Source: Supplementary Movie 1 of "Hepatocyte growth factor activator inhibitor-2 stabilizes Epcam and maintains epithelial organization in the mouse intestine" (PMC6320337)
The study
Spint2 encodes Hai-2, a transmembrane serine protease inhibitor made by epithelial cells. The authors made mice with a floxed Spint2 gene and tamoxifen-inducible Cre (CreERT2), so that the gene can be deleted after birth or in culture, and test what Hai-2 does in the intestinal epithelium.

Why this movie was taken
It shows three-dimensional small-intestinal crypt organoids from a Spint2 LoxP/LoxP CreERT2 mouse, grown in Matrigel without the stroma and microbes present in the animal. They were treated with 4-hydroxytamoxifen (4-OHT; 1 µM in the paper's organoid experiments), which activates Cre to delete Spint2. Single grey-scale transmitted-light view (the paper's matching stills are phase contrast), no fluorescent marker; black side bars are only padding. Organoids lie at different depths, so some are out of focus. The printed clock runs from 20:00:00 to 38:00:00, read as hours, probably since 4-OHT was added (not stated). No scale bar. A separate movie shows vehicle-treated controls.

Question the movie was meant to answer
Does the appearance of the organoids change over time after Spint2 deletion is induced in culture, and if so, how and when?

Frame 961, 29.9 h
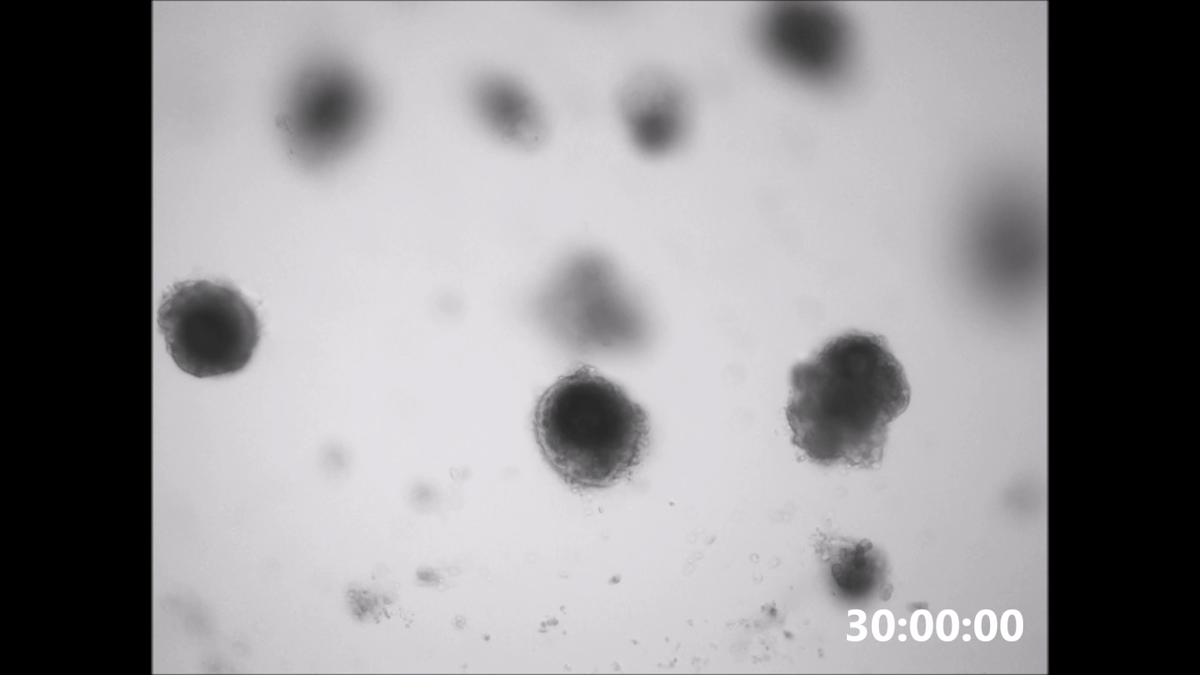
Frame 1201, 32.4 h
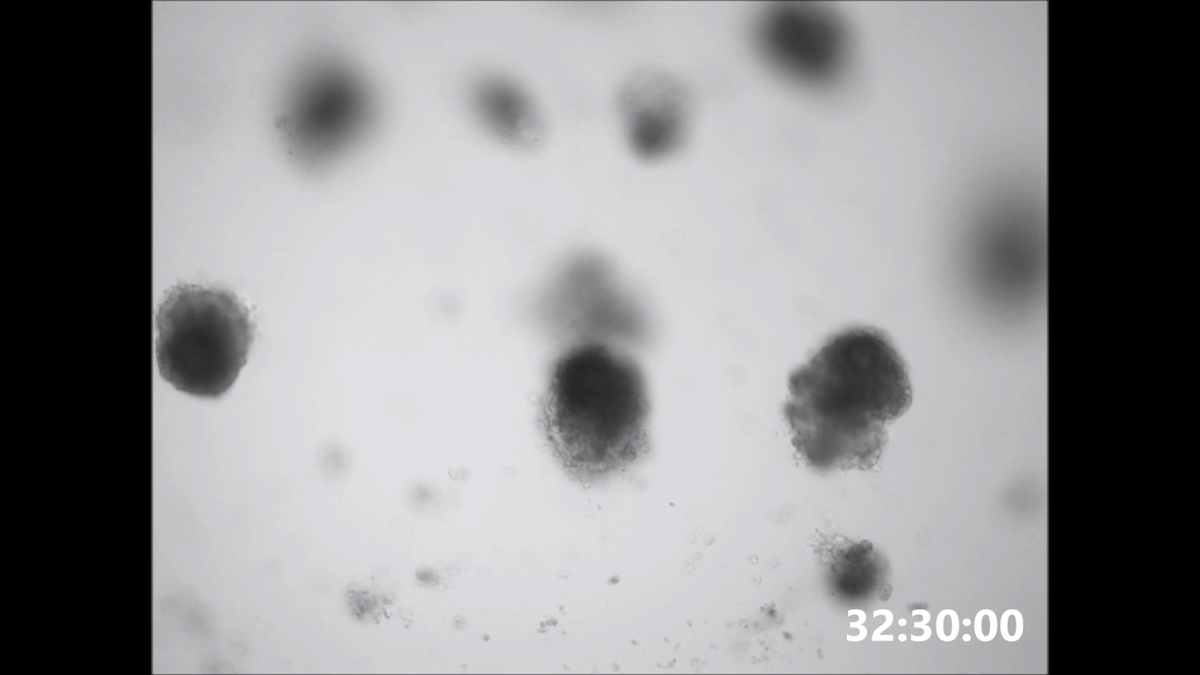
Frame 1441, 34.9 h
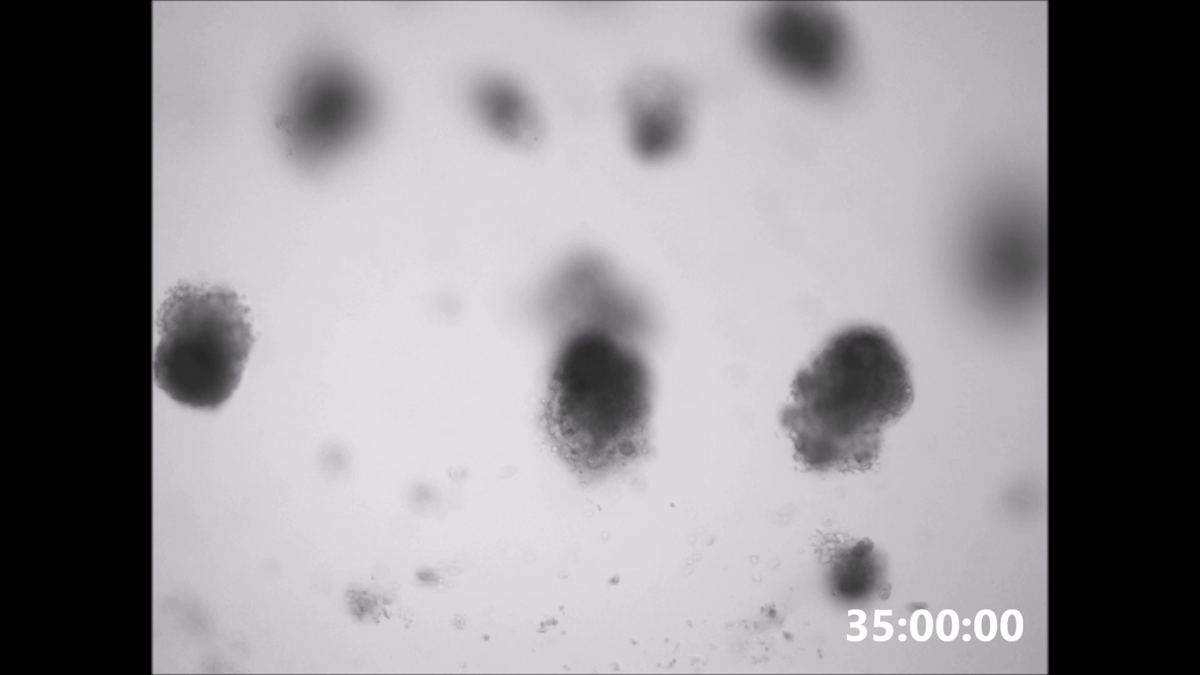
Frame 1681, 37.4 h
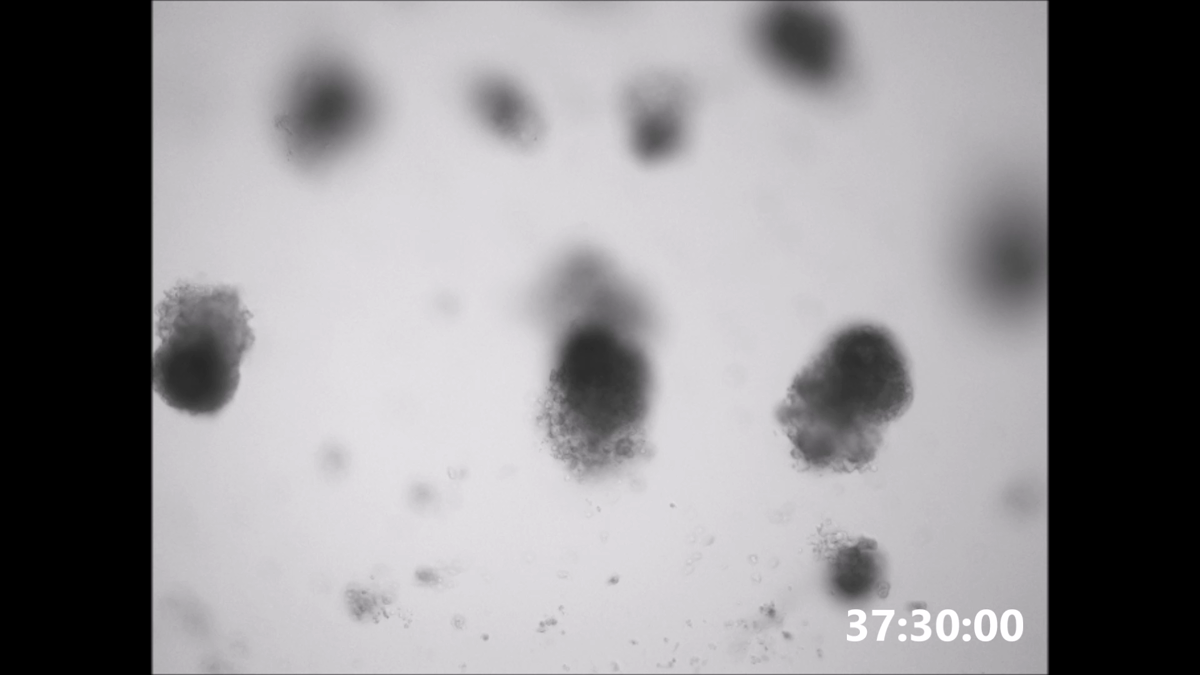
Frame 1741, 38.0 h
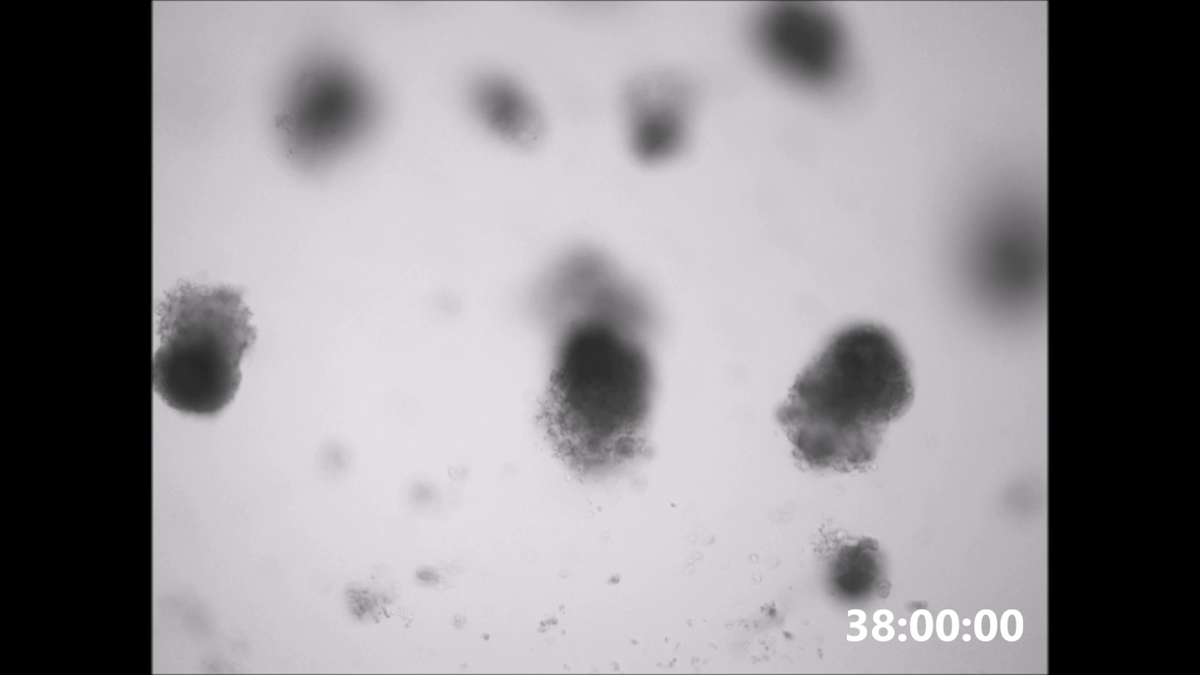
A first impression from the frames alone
A compact mass advances into the Matrigel over hours while the loosened cells behind it stay almost in place. Seen: from about 29 h the central dense core moves toward the blurred organoid above it, and the far-left core moves the opposite way. Each leaves a granular cap or skirt, and a notch develops between mass and cap in the far-left organoid. Opposite directions and stationary debris exclude gel or stage drift. The leading edge goes beyond the former wall, which inward contraction alone does not explain. Inference: either the mass is squeezed out through a weak site, or a still-cohesive patch of epithelium sorts away from cells that lost adhesion, as a mosaic of deleted and undeleted cells might do. Vehicle organoids are reported in the notes not to split in this way.

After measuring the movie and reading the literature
Failing gut organoids lose their core one-sidedly
In 5 of 9 mini-guts measured after deletion of the protease inhibitor gene Spint2, the dark core ended up partly or wholly outside the old wall on one side (slowly over hours in two of them); it is probably the plug of dead cells from inside, but this was not tested.

The identity of the moving mass, and the force, could not be tested: the movies carry no marker. What can be counted is where the dark core goes.

Small-intestinal organoids shed old cells inward; the paper's sections show vehicle lumens packed with eosinophilic debris inside an intact wall. In 5 of 9 measured 4-OHT organoids the dark core ended beyond the old outline: 4 of 4 in the main movie, 1 of 5 in the second. None of 3 usable vehicle tracks did so. These numbers are too small to prove a treatment difference, and the second movie argues that this is one route of failure, not the rule.

The slow travel described by the first reader is clear in two organoids. Drift is excluded: debris is static and they move in opposite directions. The central core shifts 1.18 starting radii and the far-left 1.26, with about three quarters of each outside the old outline. The central front runs at about 11 px/h and slows. Two parts of the description fail: the central skirt is dragged along (15-24 px against 36-50; only the left cap stays nearly put), and the mass is not compacting, since its dark area grows.

The darkness is continuous with the original luminal core. Two small spheroids lose their core fast, within one 15-minute step or under an hour, leaving a granular remnant. A 28 h section shows a broken wall with debris exposed. I therefore favour release of the luminal plug through a weak side (about 60%).

Evidence against this must be stated. On the left the rim ahead thins from 27 to 8-9 px but then persists; in the central organoid it stays 15-18 px to 31 h while the edge advances. No open breach is resolved in either. The small spheroid's total outline doubles. So cohesive epithelium may travel with the plug (about 28%). Mosaic sorting is unlikely: the floxed band is nearly gone at 28 h.

The cause is also untested here: vehicle lacks active Cre, so Cre toxicity is answered only by the paper's rescues. EpCAM-knockout organoids place dying cells outside and improve with ROCK inhibitors, which makes contraction plausible, no more.

The paper already reports rupture and cites these movies. What remains is the one-sidedness, timing and count of core exit in the movies: a modest mechanical detail.

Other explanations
1. Cohesive epithelium moves out together with the plug, leaving loose cells: about 28%. For: rim travels with the core (central 15-18 px, left 8-9 px); E-cadherin and ZO-1 kept; rimmed clumps at 36 h. Against: dark area grows; no cells resolved in the rim.
2. Sorting of undeleted from deleted cells: about 4%. For: a faint floxed band remains. Against: floxed Spint2 nearly gone at 28 h (a bulk gel from other organoids); the moving darkness starts as luminal core; two spheroids expel it in 15-60 min.
3. Drift or focus as the whole effect: about 2%. Against: opposite directions, static debris.
The rest (about 6%) is other causes.
Separate question, the trigger: Cre/4-OHT toxicity is not excluded by these movies, because vehicle has no active Cre (PMC9332190, abstract only). Rescue by aprotinin and Prss8 co-deletion in the paper argues against it.

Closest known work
PMC6320337 (source, opened): same experiment, reports organoid rupture and shows exposed debris in section. Left as new: direction, timing and count of core exit in the movies only.
PMC7912093 (opened, keyword passages): nearest other paper. Inducible EpCAM-knockout intestinal organoids; dying (caspase-3/TUNEL-positive) cells lie outside rather than in the lumen, barrier integrity falls, ROCK inhibitors improve it. Same pathway, compatible outcome; differs in gene, and no travelling core was described in the passages read.
Abstract or opening only: PMC5241865 (EpCAM loss, contractile forces at tricellular contacts), PMC10482385 (Hai-2 enteropathy independent of matriptase cleavage of EpCAM), PMC9332190 (Cre toxicity in enterocyte organoids).

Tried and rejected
First fixed-threshold track failed, replaced by a per-frame relative threshold. The central window in checks clips the mass from about 32 h, so those late values are not used. The a check time axis for movie 2 is wrong (interpolated frames kept); printed clocks used. Vehicle 'mid' and 'topL' tracks jumped and were dropped; vehicle 'low' is lumen fusion. Movie 2 right spheroid score dropped because of edge clipping. Movie 2 lower-right and left cores shift 0.46-0.47 radii but stay inside; vehicle topR shifts 0.34, so sideways core shift alone is not specific. Withdrawn from my first version: that the rim thins ahead of the core in general (1 of 2 organoids only). Searches for expulsion of organoid contents gave no direct match.

